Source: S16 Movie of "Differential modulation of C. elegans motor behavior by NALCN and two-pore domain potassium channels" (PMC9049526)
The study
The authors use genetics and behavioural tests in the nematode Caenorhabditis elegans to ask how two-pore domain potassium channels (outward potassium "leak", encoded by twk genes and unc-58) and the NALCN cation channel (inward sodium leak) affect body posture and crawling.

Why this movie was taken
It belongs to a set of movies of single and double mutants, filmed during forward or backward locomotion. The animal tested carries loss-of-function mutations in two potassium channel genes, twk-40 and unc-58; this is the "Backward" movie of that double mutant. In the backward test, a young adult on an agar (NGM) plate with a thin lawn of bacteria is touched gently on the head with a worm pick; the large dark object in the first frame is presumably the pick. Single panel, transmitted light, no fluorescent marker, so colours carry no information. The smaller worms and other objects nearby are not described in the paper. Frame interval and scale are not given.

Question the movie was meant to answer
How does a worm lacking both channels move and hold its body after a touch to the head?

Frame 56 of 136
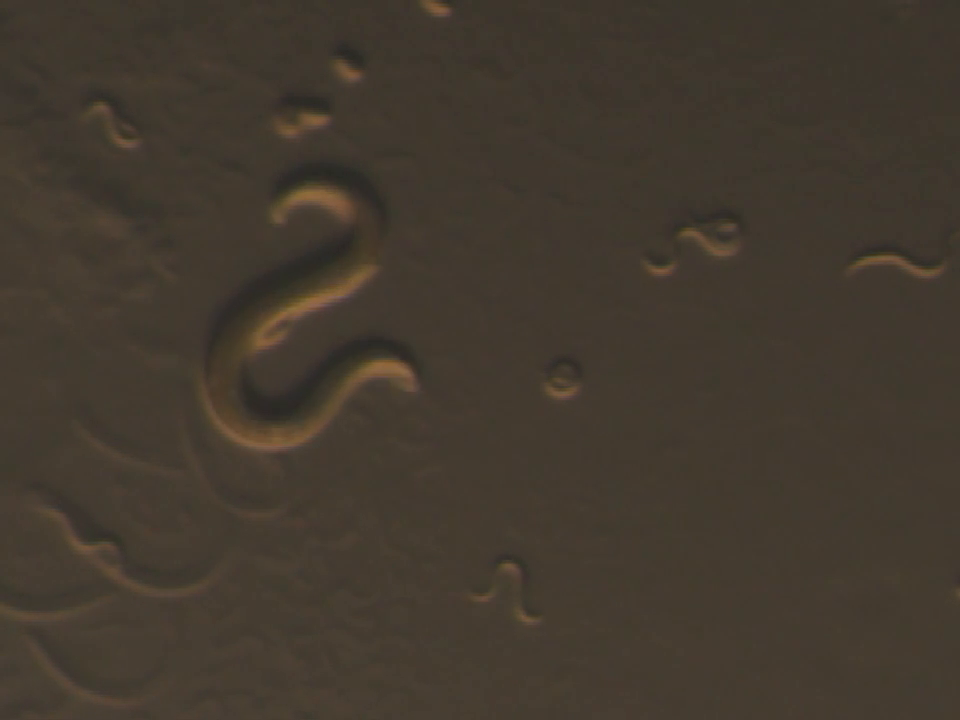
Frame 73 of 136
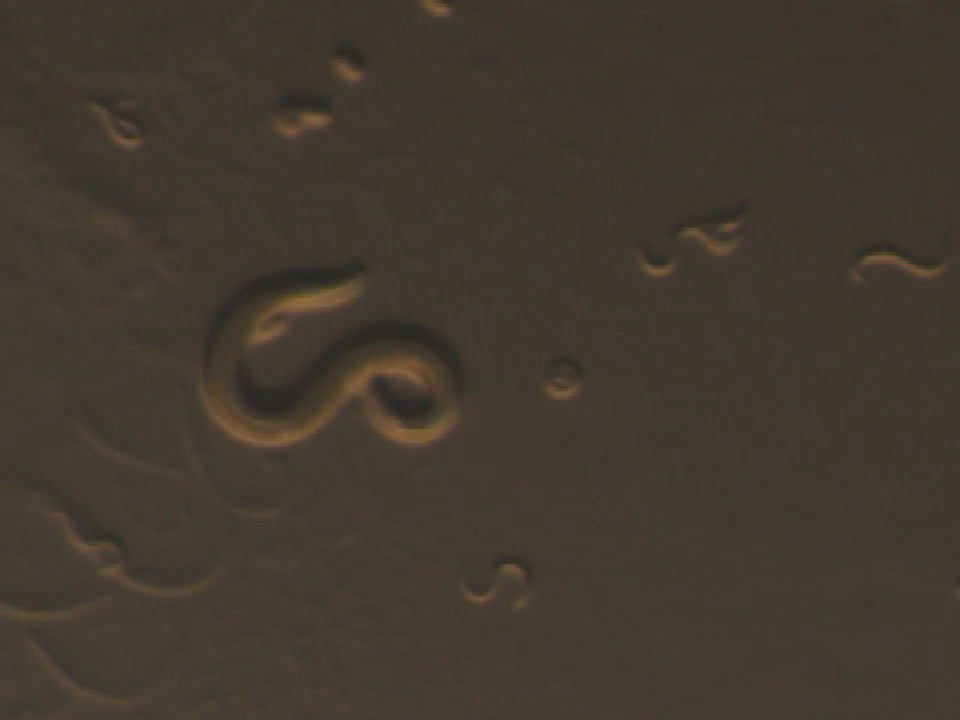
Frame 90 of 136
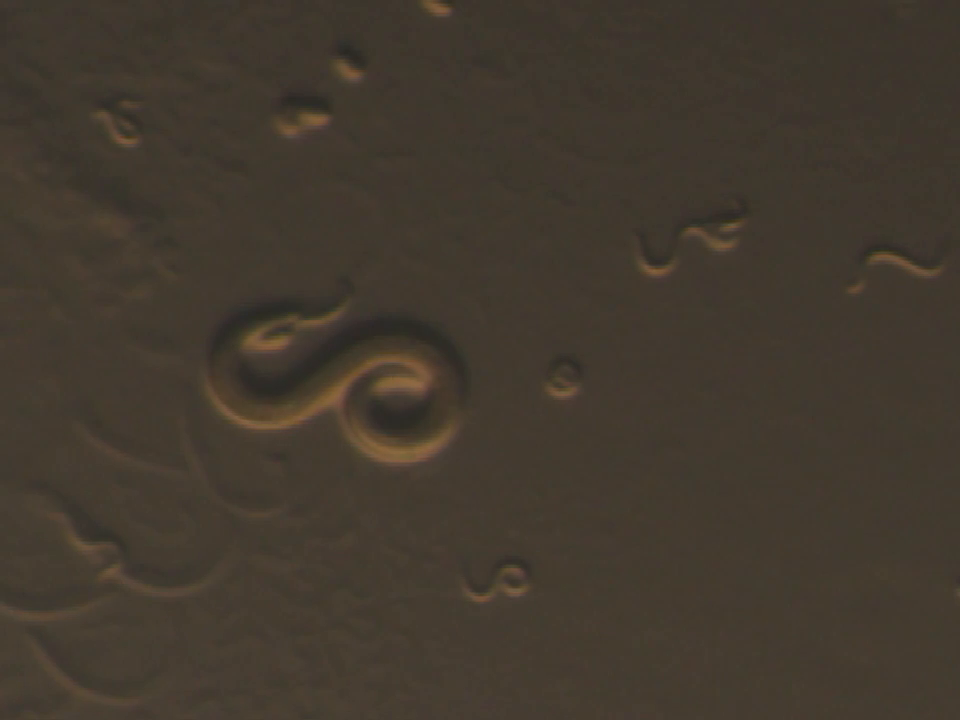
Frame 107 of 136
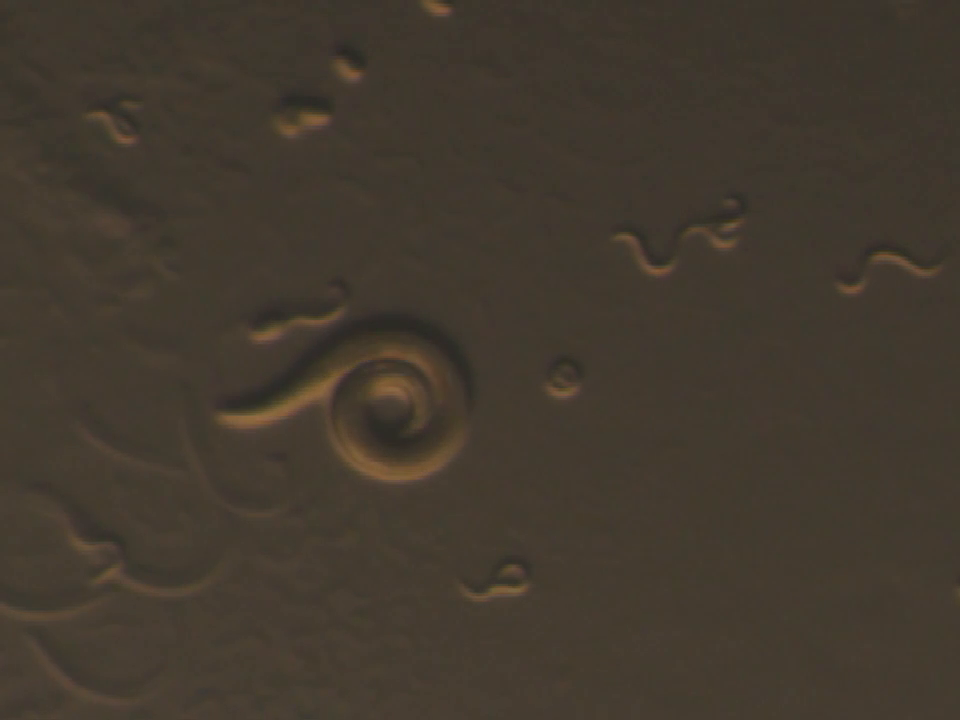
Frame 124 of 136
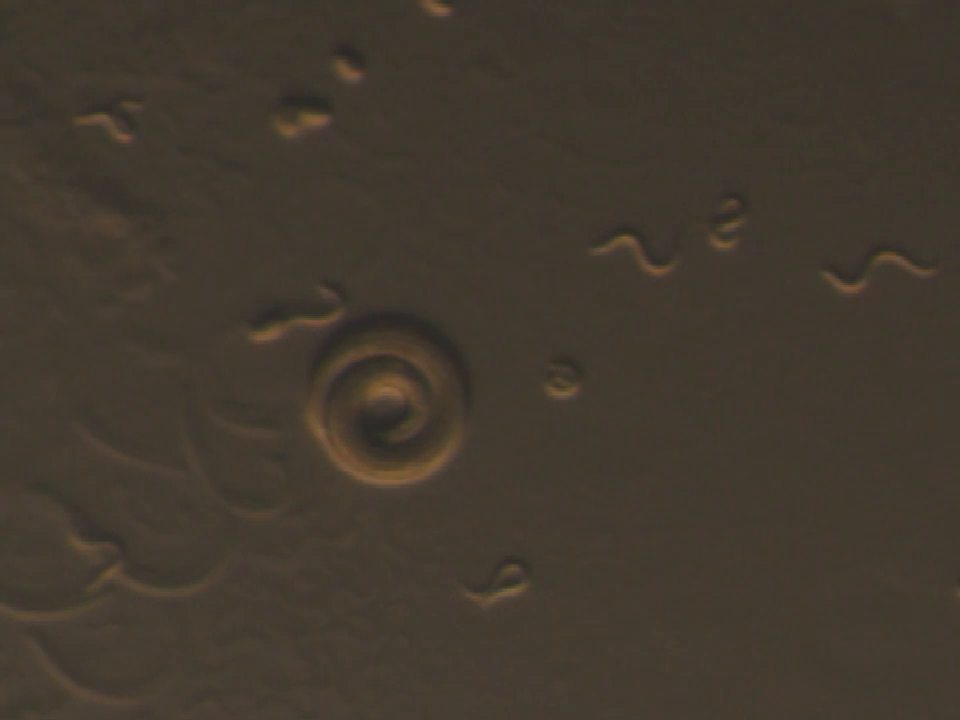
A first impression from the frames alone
A tail-led spiral winds up the whole body during the probable reversal. Seen: the leading end curls one way, meets the body by about 73, turns along the inner face of its own loop, and the body follows until it is all one flat coil. No opposite bend starts at that end. Established: a wild-type omega turn is a head bend as forward movement restarts, so a tail-led coil would be a different event. Inference: the reversal motor rhythm may stay in one phase when potassium leak is weakened. Alternatively, once the tip touches the body, surface tension and contact could force further winding without abnormal drive.

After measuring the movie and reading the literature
Backing double-mutant worm winds up tail first
In one movie, a worm lacking two potassium channels backs away from a head touch, its probable tail keeps turning one way, and the whole body follows into a flat spiral; the authors already reported this coiling, but not, in the passages read, that the tail leads.

What cannot be tested comes first. This is one animal without a head marker. No other head-touch movie of this genotype exists, nothing records neurons or muscle, and no movie prevents self-contact. Cause is therefore open.

What is seen agrees with the first reader. Up to frame 31 the worm's pick-side end moves out, and its long tapered end withdraws along a groove. By frame 36 direction has reversed and the tapered end leads. With the pick on the other end and a pale pointed leading tip, this is very probably the tail. The leading part hooks one way, changes side at about frame 46-49, and shows no clear opposite bend again. Tip positions read by hand give about 570 degrees of one-way turning by frame 112, against at most about 180 degrees in the more coarsely sampled wild-type movie. The other end joins the disc at about 115.

Some numbers weaken a clean story. The tip heading steps back twice, by 19 and 24 degrees. The first, opposite swing of the tip measures only about 21 degrees, so it rests mainly on body shape. The loop also widens while the tip creeps, so the body slips sideways as well as following. Automatic tracking failed.

Stickiness alone is unlikely: about 270-285 degrees of turning precede contact at about frame 73, and the same worm earlier slides free after lying crossed over itself. The same genotype going forward crosses itself without winding up. Contact probably helps later. Very deep bending that blocks the next bend has not been separated from failed side-switching.

Tail-led coils appear in 2 of 2 head-touch movies of the two double mutants that the paper calls backward coilers (S16 and S14) and in 0 of 2 of wild type and the twk-40 single. Against a strict link to touch and backing, untouched larvae of unknown genotype form rings in S16 and S15, and a forward movie of twk-48 twk-40 forms a passing ring.

The paper already reports that head touch, but not tail touch, makes this double mutant coil, citing this movie, and lists 'Coiler' under backward movement. I did not find the leading end or the missing side switch there. That is a detail added to a reported phenotype.

A backward rhythm stuck in one phase by weak potassium leak fits the expression map, the nca-1(gf) coiler and the long-lasting currents of the backward circuit. Those currents were tied to other potassium channels, so the mechanism is only an inference.

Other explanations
(1) Very deep bending: the tail bends so far that it meets the body and the next opposite bend is blocked. About 35%, not separated from failed switching by any measurement here; the paper itself calls this double 'very deep curvature'. Against it as sole cause: 270-285 degrees of one-way turn come before contact. (2) Contact or surface tension alone: 8% as sole cause, but a likely helper after frame 73. Against: the same worm lies crossed over itself at 8-33 and slides free; S15 crosses itself without a spiral; the S4 tail loops onto its body, then the worm withdraws. For: after 73 the tip does run along the inner face of its own body, and no contact-free test exists. (3) Head-led omega or delta turn misread: 5%. Against: pick side, reversal, tapered pale leading tip; S3 ends with a loop at the end that had been trailing. (4) Not specific to touch or backing: one small larva is a closed ring through most of S16 and another folds up, neither touched by the pick; a larva is often a ring in S15; S13, filmed as forward, forms a transient ring. Genotype of larvae and leading end are unknown, but these count against a coil confined to touch-evoked backing. (5) Splice or frame artefact: not found.

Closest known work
Nearest, opened: PMC9049526, the source itself: same movie, same head-touch coil. Left as new: only that the probable tail leads and that it stops changing side, in 2 animals of 2 genotypes. PMC5780044 (opened, passages): A-type motor neurons are local oscillators for backing; slow tail-led bends can uncouple from the head; no whole-body coil in the passages read. PMC8966088 (opened, passages): long-lasting rhythmic currents of the isolated backward circuit, restrained by BK, Na+-activated K+ and Kv4 channels; nca-1(gf) increases reversal; other channels. PMC7986531 (opened, passages): loss of GABA transmission slows alternation and shrinks the body after harsh touch; different phenotype. PMC6062986 and PMC3614513 (not opened, abstracts only): reversal followed by tight omega turn. Recalled leads, untested: unc-4 and unc-55 are classically said to coil when backing; checks returned no paper that I could use to check, so prior reports of tail-led backward coils may exist.

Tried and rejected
Automatic mask and skeleton tracking of the leading end: failed through relief shading and self-overlap. Vulva position to tell dorsal from ventral: none visible; the bright vulva-like object stays behind on the agar by 99-103. Splice artefact: not found. Contact as sole cause: unlikely, from pre-contact turning and harmless crossings. Larval rings as proof that coiling is spontaneous: crops partial and genotype unknown, kept only as evidence against touch specificity. First S9 view failed because the folder was not offered to the viewer; it was read with a script instead.

